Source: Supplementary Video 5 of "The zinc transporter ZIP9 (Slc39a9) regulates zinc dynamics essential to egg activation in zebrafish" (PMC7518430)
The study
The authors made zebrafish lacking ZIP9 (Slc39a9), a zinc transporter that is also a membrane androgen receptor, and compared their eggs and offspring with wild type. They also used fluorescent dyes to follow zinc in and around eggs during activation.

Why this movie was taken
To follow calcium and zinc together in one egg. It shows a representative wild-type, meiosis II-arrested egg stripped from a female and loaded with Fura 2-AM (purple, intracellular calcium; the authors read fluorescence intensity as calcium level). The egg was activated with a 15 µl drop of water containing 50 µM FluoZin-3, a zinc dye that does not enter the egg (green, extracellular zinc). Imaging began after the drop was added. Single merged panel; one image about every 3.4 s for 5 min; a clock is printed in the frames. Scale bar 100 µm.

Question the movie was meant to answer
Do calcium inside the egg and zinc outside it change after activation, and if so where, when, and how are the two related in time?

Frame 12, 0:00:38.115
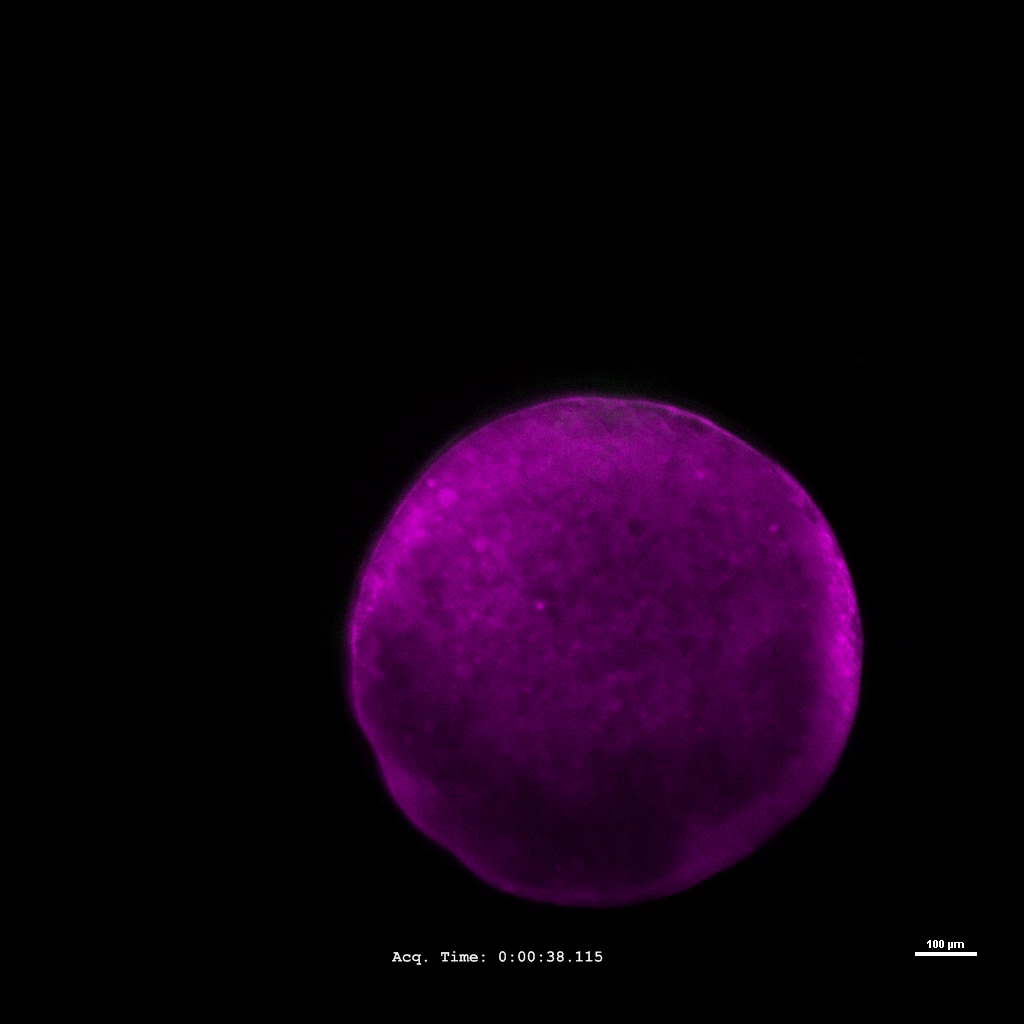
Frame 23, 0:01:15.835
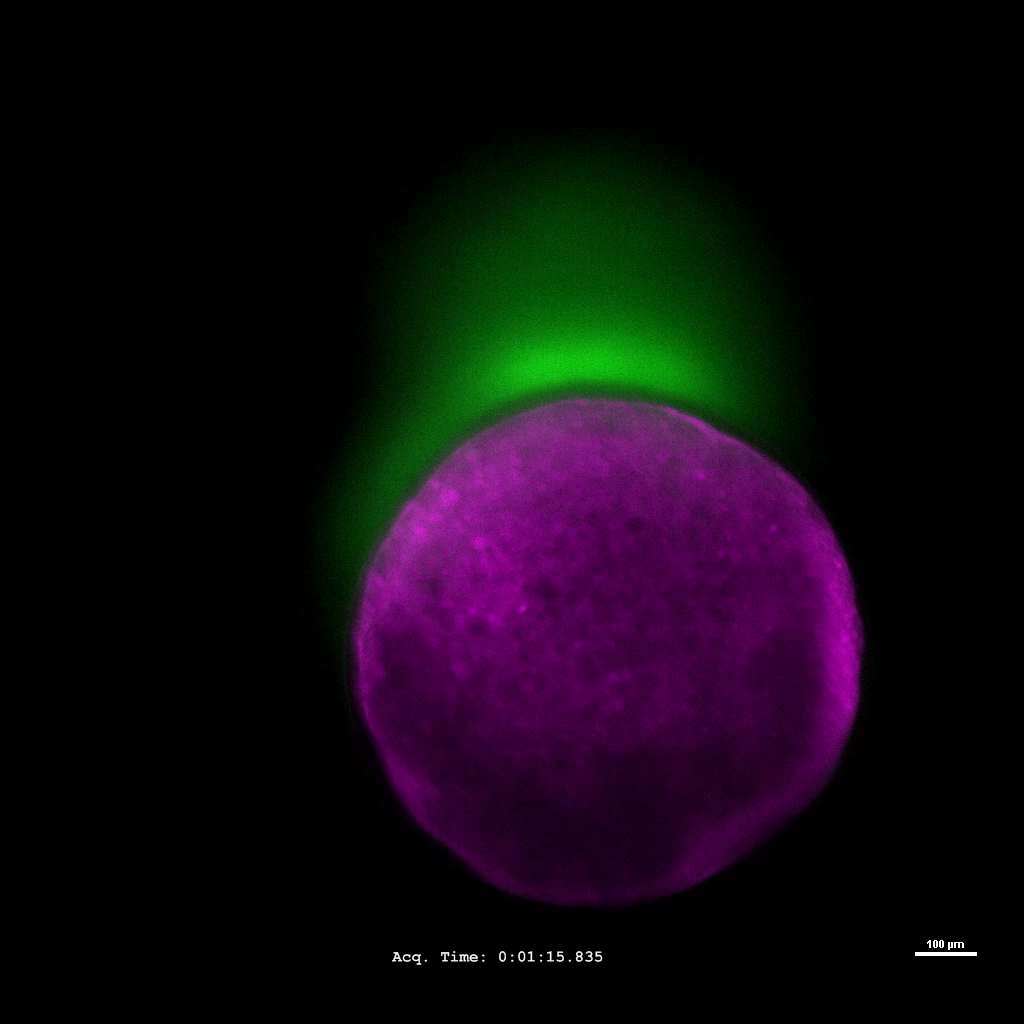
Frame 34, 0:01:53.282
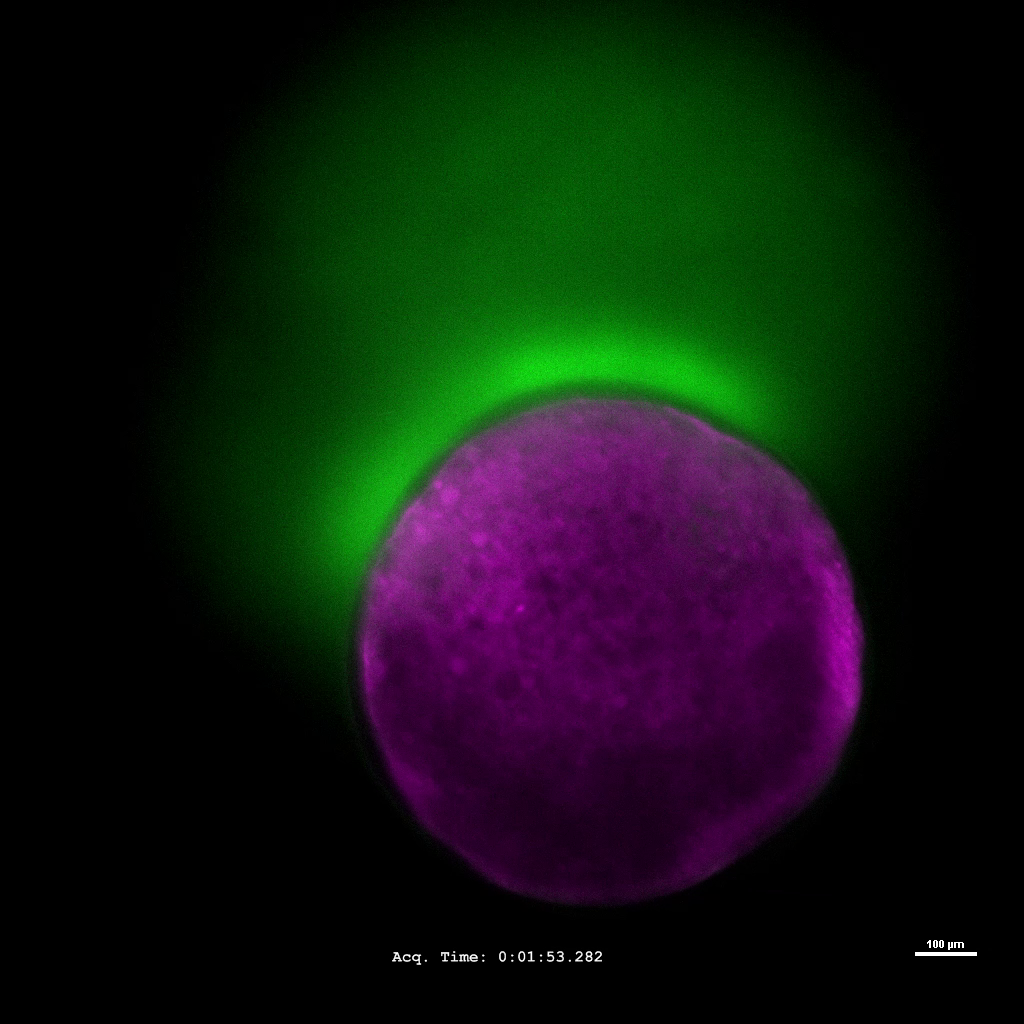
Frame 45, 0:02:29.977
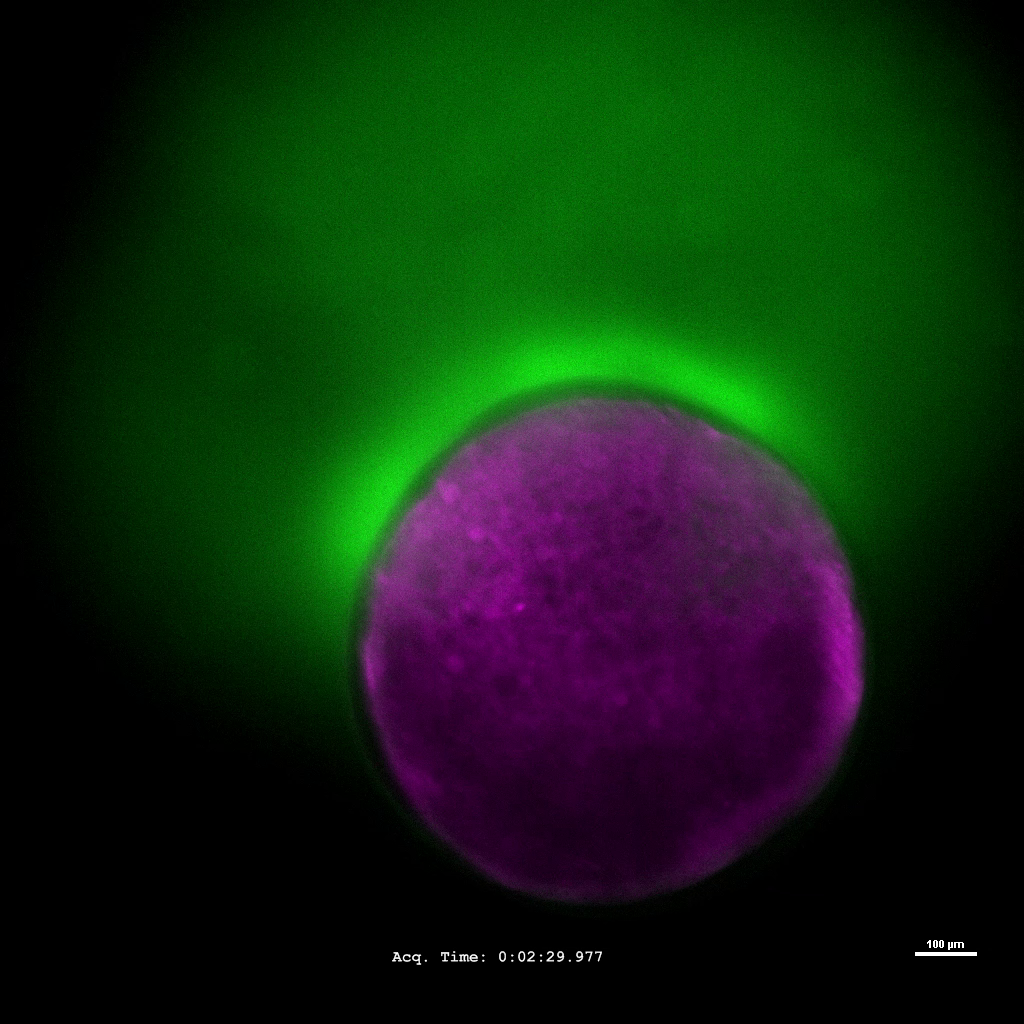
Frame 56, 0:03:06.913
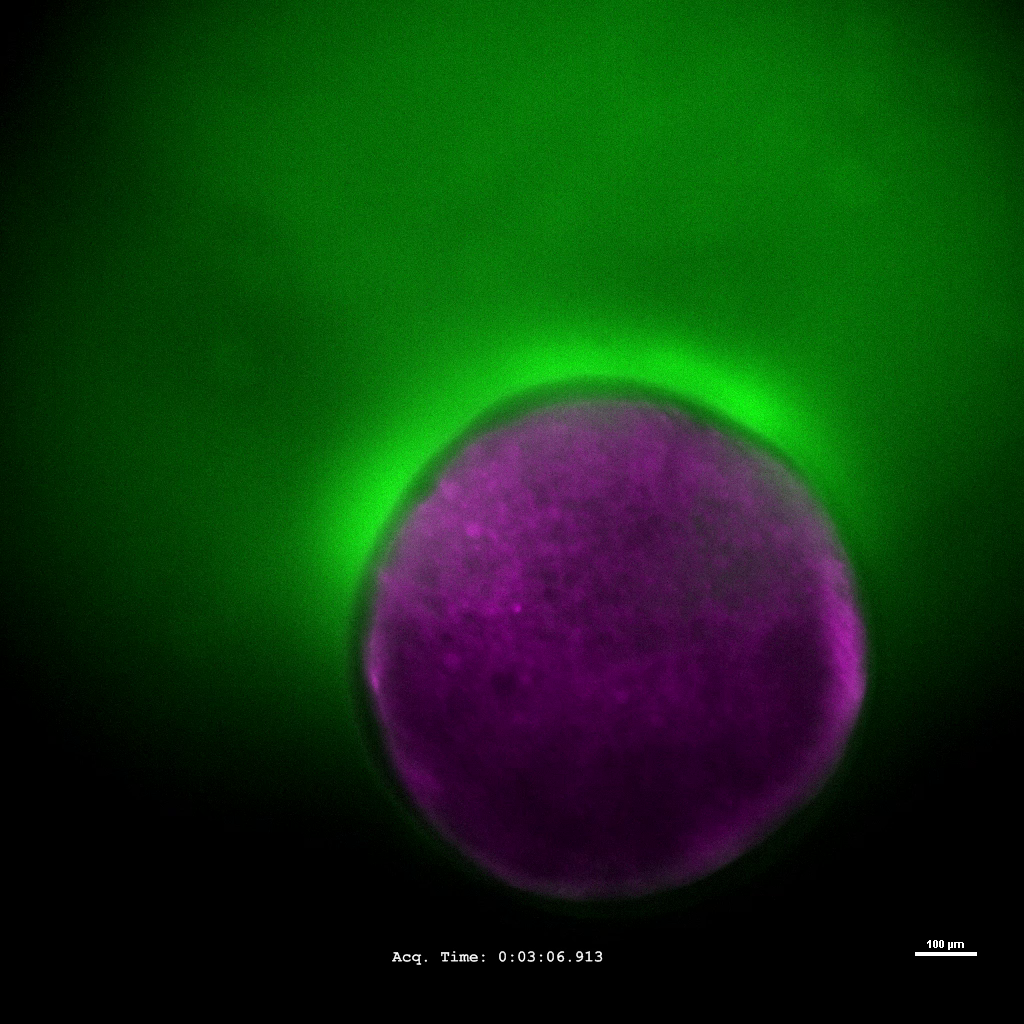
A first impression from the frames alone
Zinc signal first peaks away from the egg, then the band sharpens and moves closer. At frames 16-18 the brightest FluoZin-3 is a diffuse cap separated from the egg by a dark zone. By eye its centre is several tens of micrometres off the surface. By frames 31-45 the band hugs the egg more closely and has a sharp inner edge that follows the envelope. Zinc leaving the egg into water already full of dye should be brightest at the surface first. A maximum that starts off the egg and closes in suggests a reaction front where outgoing zinc meets dye moving inward through or toward the chorion. If so, the apparent 25 s calcium-to-zinc delay partly measures dye arrival. Out-of-focus egg curvature or a perivitelline barrier could add to the effect.

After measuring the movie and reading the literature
Zinc glow starts on egg, brightens outside chorion
In one zebrafish egg the zinc glow is seen first on the egg surface and about seven seconds later outside it, and the dark gap between them does not close; its outer limit stays still while the egg shrinks away, as the egg's outer coat would.

On activation, zebrafish cortical vesicles empty beneath the chorion, which separates from the egg. The first reader saw the zinc glow start off the egg and close in, and proposed an inward-moving front where zinc meets dye. The decisive controls (brightfield, dye-equilibrated eggs, inert dye) do not exist for this movie, so cause stays untested.

The off-surface maximum is real: 43-60 µm outside the calcium-dye edge from frame 15, with a darker gap. It is not the first signal. The egg face passes +5 grey levels at 35.3 s and the water outside at 42.0 s, and the face leads in 8 of 11 sectors; three weak or marginal sectors go the other way. The band does not close in: peak distance stays at 32-38 px from frame 16 to 67, with only a 3-4 px dip in half-rise distance. This nearly meets the finding's own refuting condition.

The inner edge stays where it is while the egg shrinks. The membrane recedes 5-12 px in 10 sectors between frames 31 and 67; the edge follows fully in none and moves 3 px or less in 9. The other six sectors do not discriminate. At frame 45 the edge lies near the original outline (-2.2 ± 4.4 px), but its scatter about the current membrane is no larger, so that comparison alone proves nothing. The likeliest identity is the chorion, the gap being the perivitelline space. A faint earlier rim supports this in 4 of 9 sectors and is missing in 5.

The gap probably holds less zinc-bound dye. Models with equal dye-zinc place the maximum close to the membrane at every tilt tried. They are rough: none reproduces the full peak distance. The gap fills slowly, from 0.48 to 0.71 of outside.

The other movies disagree. In wild-type Movie 3, with the chorion already raised, this space is brightest. Mutant Movie 4 develops a dark crescent there, but late and without a release cap. So a dim space appears in 1 of 2 other movies, the off-surface cap in none.

Calcium peaks at 14.3 s, so its order before visible zinc holds. Reading outside the chorion adds about 5-7 s. Whether late dye arrival hides earlier zinc cannot be told, since unbound dye is clipped to black.

The source shows the gap in Fig. 6A without comment and plots only regional traces. PMC7423145 reports zinc release from fish eggs, without radial analysis in the passages read. What remains is a modest assay caution from one egg.

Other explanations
1. Inward-moving reaction front (first reader), about 5-10%. For: an off-surface maximum. Against: peak position nearly constant; face lights first in 8 of 11 sectors. A stationary meeting of zinc and dye at the chorion is not excluded.
2. Tilted release site, egg curvature or defocus as main cause, about 15%. For: single wide-field plane; my model underestimates peak distance, so some optics are unmodelled. Against: caps tilted -40 to +60 degrees with uniform dye-zinc give a peak 1-4 px from the membrane and gap 0.85-0.97; a curvature effect should follow the membrane, and the edge does not in 10 of 10 sectors.
3. Clipping, saturation or refocus, below 5%. Background is clipped to 0 early, but the band profile is not flat-topped.
4. Dye arrival sets much of the calcium-to-zinc delay, about 20%. Glow on the face by 33-35 s suggests dye is there by then, but earlier zinc could be invisible. Seen: reading outside instead of on the face adds 5-7 s at +5 to +20 grey levels and 2.5 s at +30.

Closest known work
Nearest opened: PMC7423145 (passages). Same: FluoZin-3 shows zinc leaving zebrafish eggs on hydration (6 of 7 eggs; 1.1e12 zinc per egg), and in Xenopus zinc release coincides with envelope lifting. Different: no radial profile, dark gap or dye-entry analysis in the passages read. Left as new: only the order face-then-outside and the fixed dim gap in one egg.
PMC7518430 (source, opened): same movie, ROI traces only.
PMC13669407 (passages): Xenopus; leaves open how released zinc distributes in the jelly and binds the envelope.
PMC11821946 (passages): review; zebrafish cortical granules empty into the perivitelline space with chorion elevation; no zinc profile.
PMC11578979 (abstract only): chorion limits nanomaterial entry; not a small dye or activation.

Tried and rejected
Closing-in by radial profiles: rejected. Fura bleed-through: unlikely. Uniform dye-zinc with occlusion, NA 0.1-0.4 untilted and NA 0.1-0.2 tilted -40 to +60 degrees: rejected. My own frame-45 snapshot argument: found not to discriminate, replaced by the time test. My earlier statement that Movie 4 has no dark gap: withdrawn, a late one is visible. A universally dark space: rejected by Movie 3. Movies 1 and 2 not opened (intracellular FluoZin-3-AM).

